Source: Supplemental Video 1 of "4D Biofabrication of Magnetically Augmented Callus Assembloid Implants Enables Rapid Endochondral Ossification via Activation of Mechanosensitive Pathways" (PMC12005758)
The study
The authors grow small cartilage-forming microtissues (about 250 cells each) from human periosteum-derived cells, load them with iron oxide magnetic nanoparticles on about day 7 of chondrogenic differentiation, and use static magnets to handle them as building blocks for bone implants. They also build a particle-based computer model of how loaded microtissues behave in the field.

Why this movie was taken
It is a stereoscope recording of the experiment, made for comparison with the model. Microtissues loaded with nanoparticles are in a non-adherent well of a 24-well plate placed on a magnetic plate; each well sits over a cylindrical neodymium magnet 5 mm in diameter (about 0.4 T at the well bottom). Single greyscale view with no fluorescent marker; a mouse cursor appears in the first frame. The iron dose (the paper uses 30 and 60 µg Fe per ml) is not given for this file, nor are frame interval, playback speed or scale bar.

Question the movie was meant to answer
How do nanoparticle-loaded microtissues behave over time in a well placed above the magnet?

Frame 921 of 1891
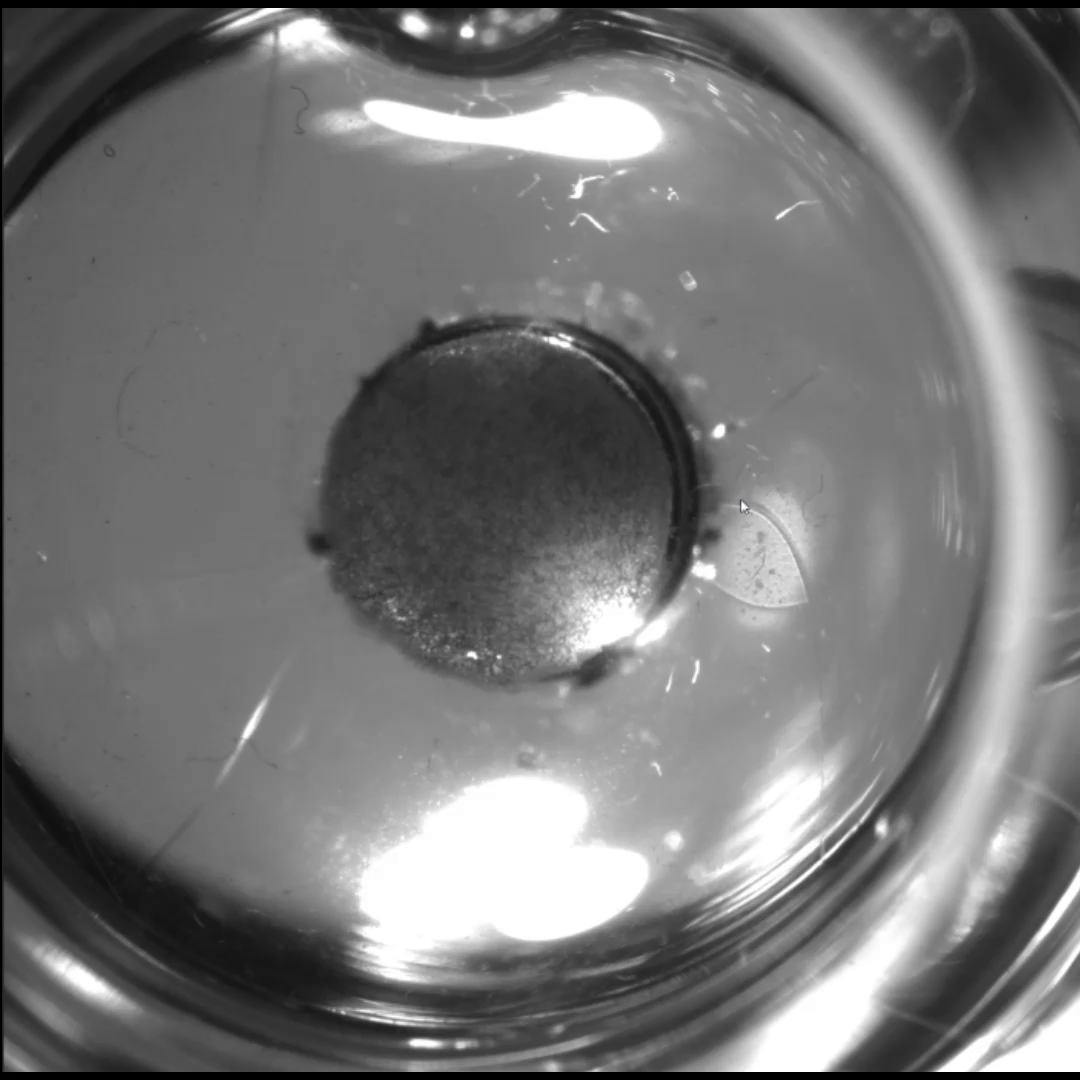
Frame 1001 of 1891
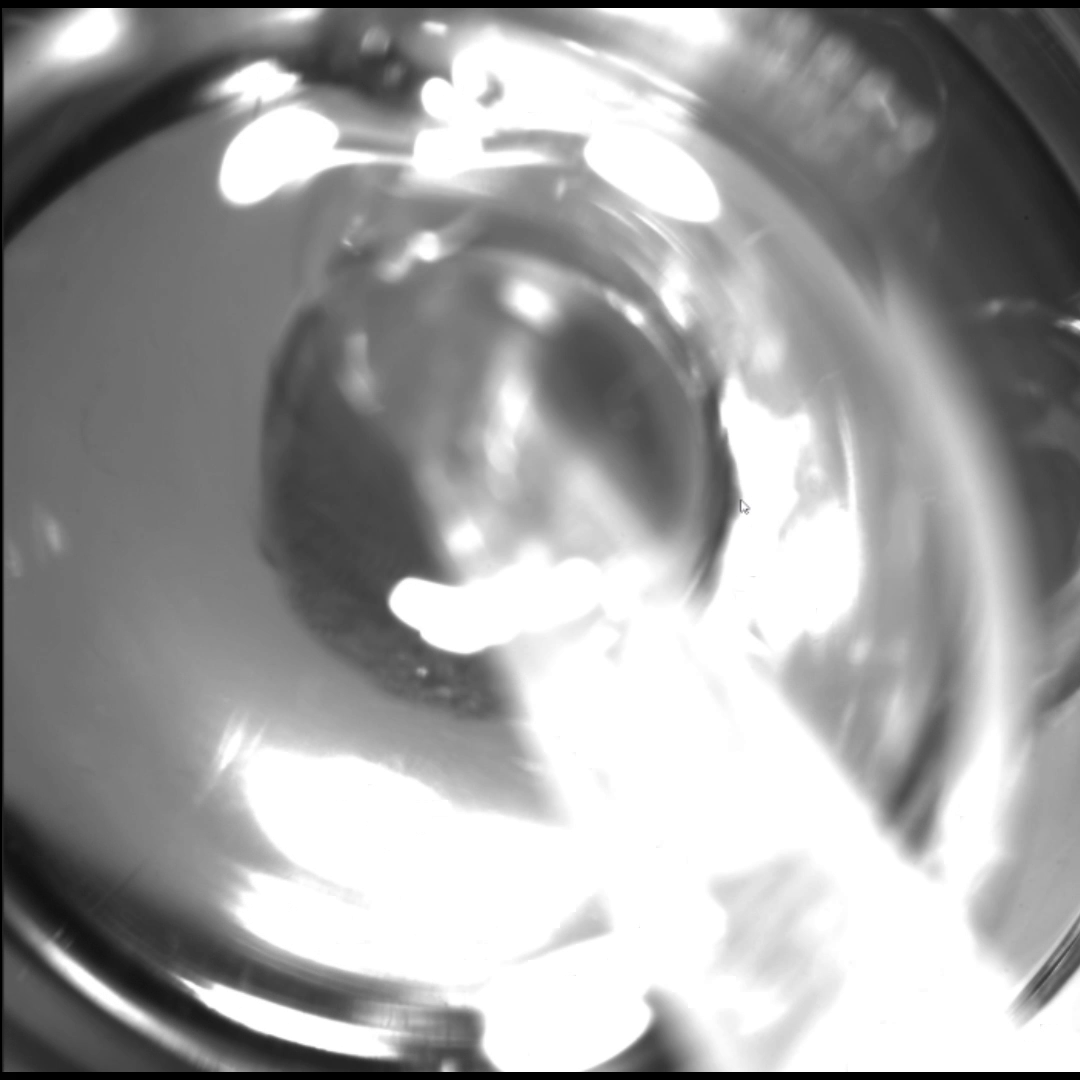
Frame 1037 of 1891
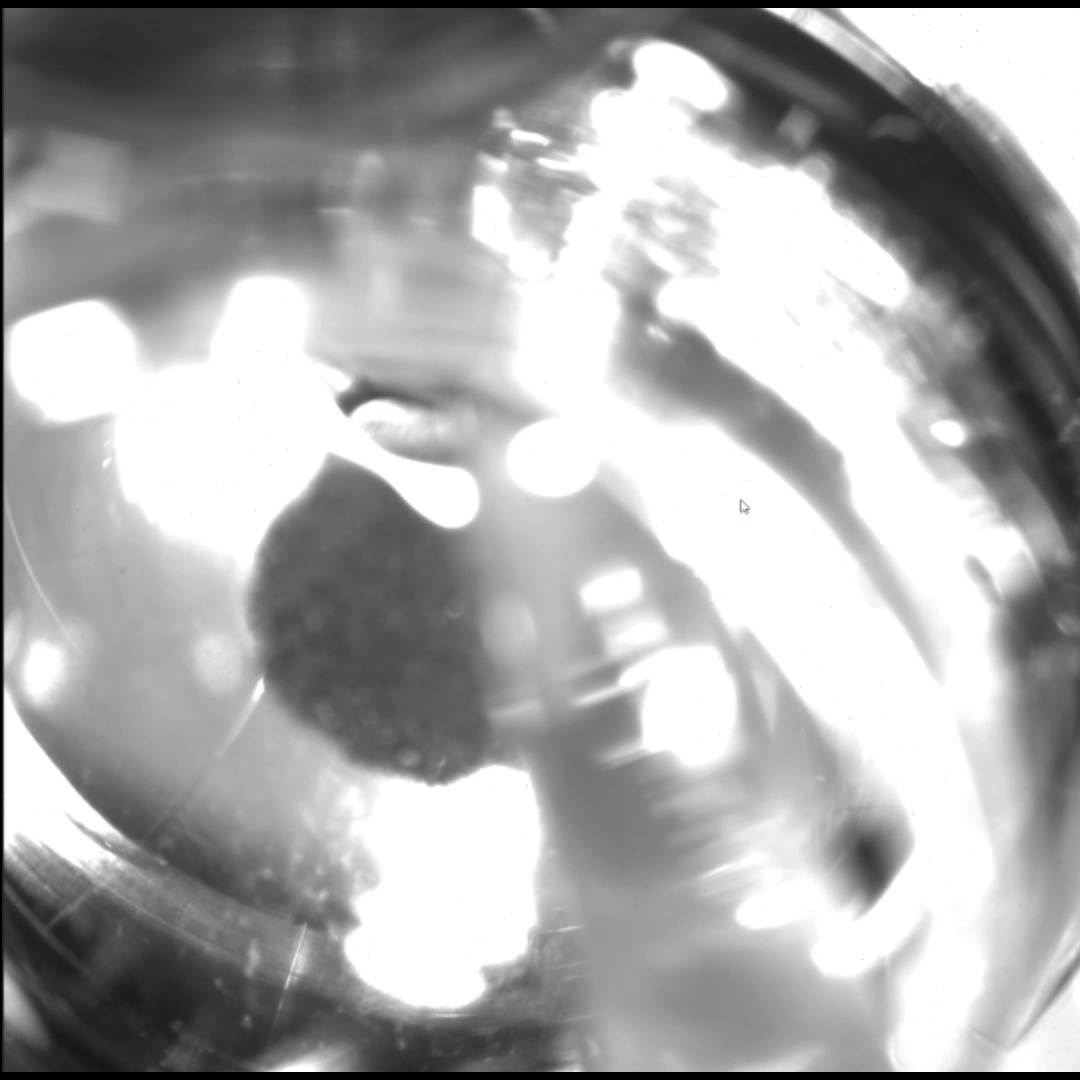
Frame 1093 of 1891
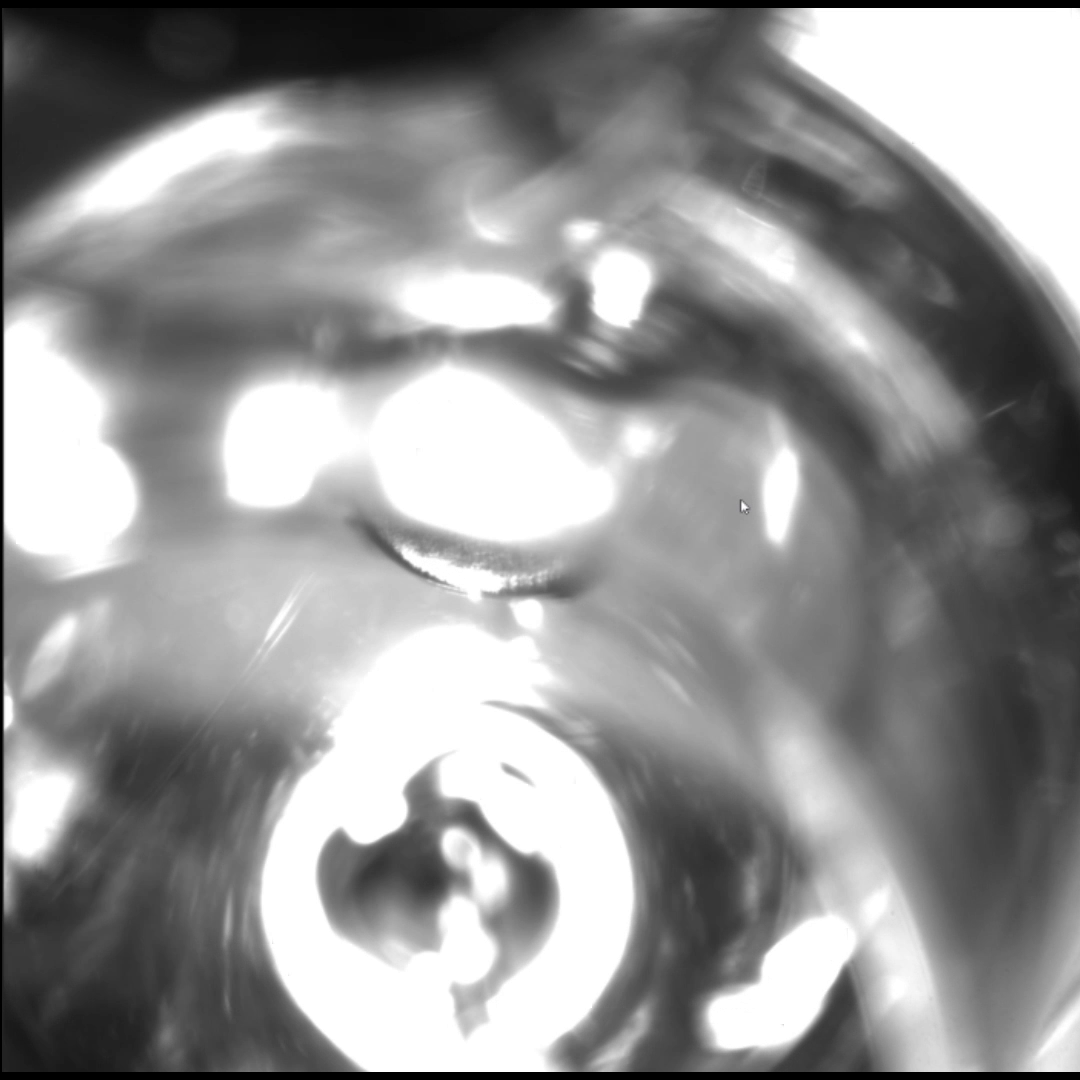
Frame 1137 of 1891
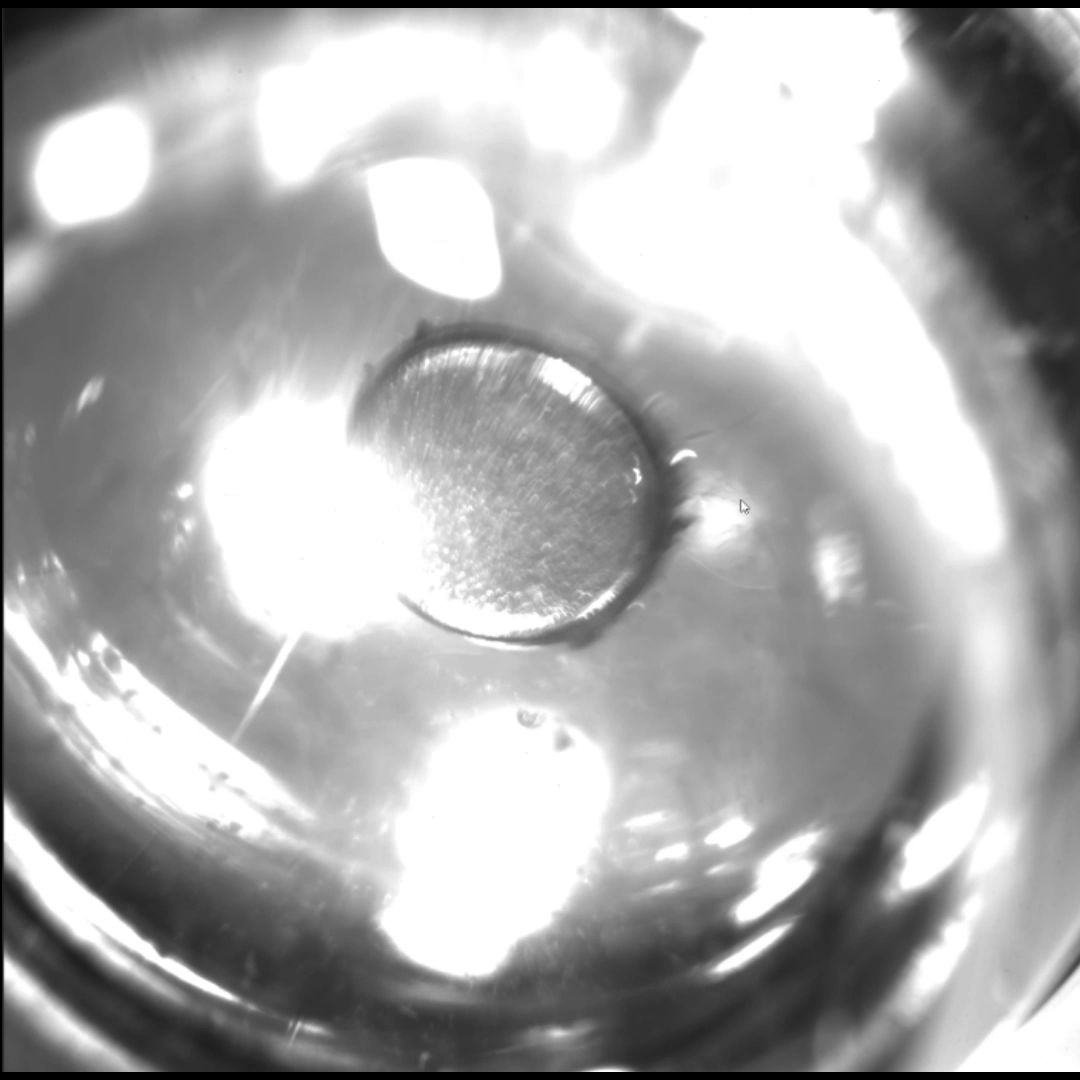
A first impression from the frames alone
The disc keeps its round shape while it appears displaced well away from the magnet face. At frame 1079 the disc is continuous and of normal width. Its apparent position is roughly half a magnet width from where the magnet appears at frames 1093 and 1133. If the offset is real, the tissues stayed together with much weaker magnetic trapping. That would make this the closest thing in the movie to a magnet-removal test, and the summary says no such test was seen. Early adhesion, residual dipole attraction or simple lack of flow could hold the shape. The plate may have been lifted or tilted and the liquid surface is strongly curved, so parallax and refraction could create much of the offset.

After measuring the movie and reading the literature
Tissue disc slides off-centre intact, then gets scattered
In one well, a packed disc of iron-loaded cartilage microtissues slid partly off its magnet without losing its outline, but was soon scattered back into separate microtissues, so staying whole while the magnet was still there does not show that they had stuck together.

The decisive test, lifting the magnet away, was never made in this movie. What it shows is narrower: in one well, in 2 of 2 off-centre episodes, a gathered disc of microtissues kept its outline while the magnet remained.

In the first episode, a floor scratch that was clear of the disc (frame 993) meets the disc edge at 1029-1049, while the magnet rim is exposed above the disc. The bright scratch is not visible at 1057-1081 and is seen again largely where the disc had lain once the disc has gone. Refraction cannot easily make a thin disc cover a mark formerly outside it. The offset is about a quarter to a half of a magnet diameter. Glare, an oblique view and conflicting template matches prevent a better figure.

During 1057-1081 the interior moves together by 24-30 px and decelerates, with spacing at 0.98 of its start. The disc settles as one body and does not spread.

Then it is gone from its place by 1085, and by 1149-1189 the floor carries 65-85 detected microtissues, against 6-7 before. In this single event the disc was therefore re-dispersible. The break-up itself is blurred, and a liquid jet is my inference. Weak adhesion that flow can break is not excluded.

In the second episode the regathered disc, with less time to assemble, shifts about 63 px from a rim glint and recentres. Not all of this is sliding: the scratch and the glint themselves separated by about 49 px, so plate movement or parallax contributes. Still, long contact was not needed for the outline to hold.

I had thought displacement tightened the disc. A control went against that: both discs also tighten at rest, by 1.4-4.0% over 176-688 frames, compared with 7.4% in the disturbed interval, where a scale control failed. I drop that claim.

The simplest account is a packed raft held by a field that was still present; the relative roles of field, friction, dipole attraction and adhesion are untested. The source paper uses this movie for gathering time and area. The text passages, Figs 1-3 and supplementary legends examined show no handling or removal test; supplementary images could not be displayed. Printed cells have already been judged by whether they hold together on magnet removal (PMC4568483), and stem-cell bodies keep their shape when released on day 3 (PMC5596024). What remains new is small: preformed cartilage microtissues behaving as a movable, re-dispersible raft, in one well.

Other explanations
1. Refraction or parallax only, disc never off-centre: about 12%. For: oblique view, curved liquid, ambiguous matching at 1081-1097, and 49 px scratch-glint separation in episode two. Against: disc covers a mark formerly clear of it.
2. Early adhesion or fusion holds the disc: about 8%. For: moves as one body; both discs tighten slowly at rest, which compaction by cells or by the field could each give. Against: separate microtissues after flow, and the younger disc behaves alike. Adhesion weak enough for flow to break is untested.
3. Dipole attraction between loaded tissues is the main glue: about 5%. Untested: the field was never off.

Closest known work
Nearest: PMC4568483 (opened): cells magnetically printed for 15 min are 'connected but loose' and are judged by staying together when the magnet is removed. Same question, true removal; there single cells, here preformed microtissues only displaced within the field.
PMC5596024 (opened): magnetised stem-cell bodies keep shape when released from magnets on day 3; long cohesion time.
PMC7363443 (opened, passages): levitated chondrosphere assembly; nothing on displacement in passages read.
Left as new: only that preformed cartilage microtissues, in one well, shift off-axis as a raft and can be scattered and regathered.

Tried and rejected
Compaction as a special effect of displacement: the control went against it. Spacing also falls at rest: 3.2% over 109-297, 4.0% over 297-985, 1.4% over 1401-1589, 1.6% over 1713-1889, versus 7.4% over 1589-1701. Displaced tightening is faster but handled frames also change view and liquid surface. A floor-mark scale control for that episode failed (min NCC 0.51), so optical scale change is not excluded.
Also: scratch-tail and wall matching across 1081-1097 inconsistent, so no exact offset; masks before handling merged with magnet shadow; rim-top matching poor (NCC 0.61), a rim glint used instead (min NCC 0.92). Supplemental Video 2 would not open as a movie. Frame interval unknown, so no seconds.

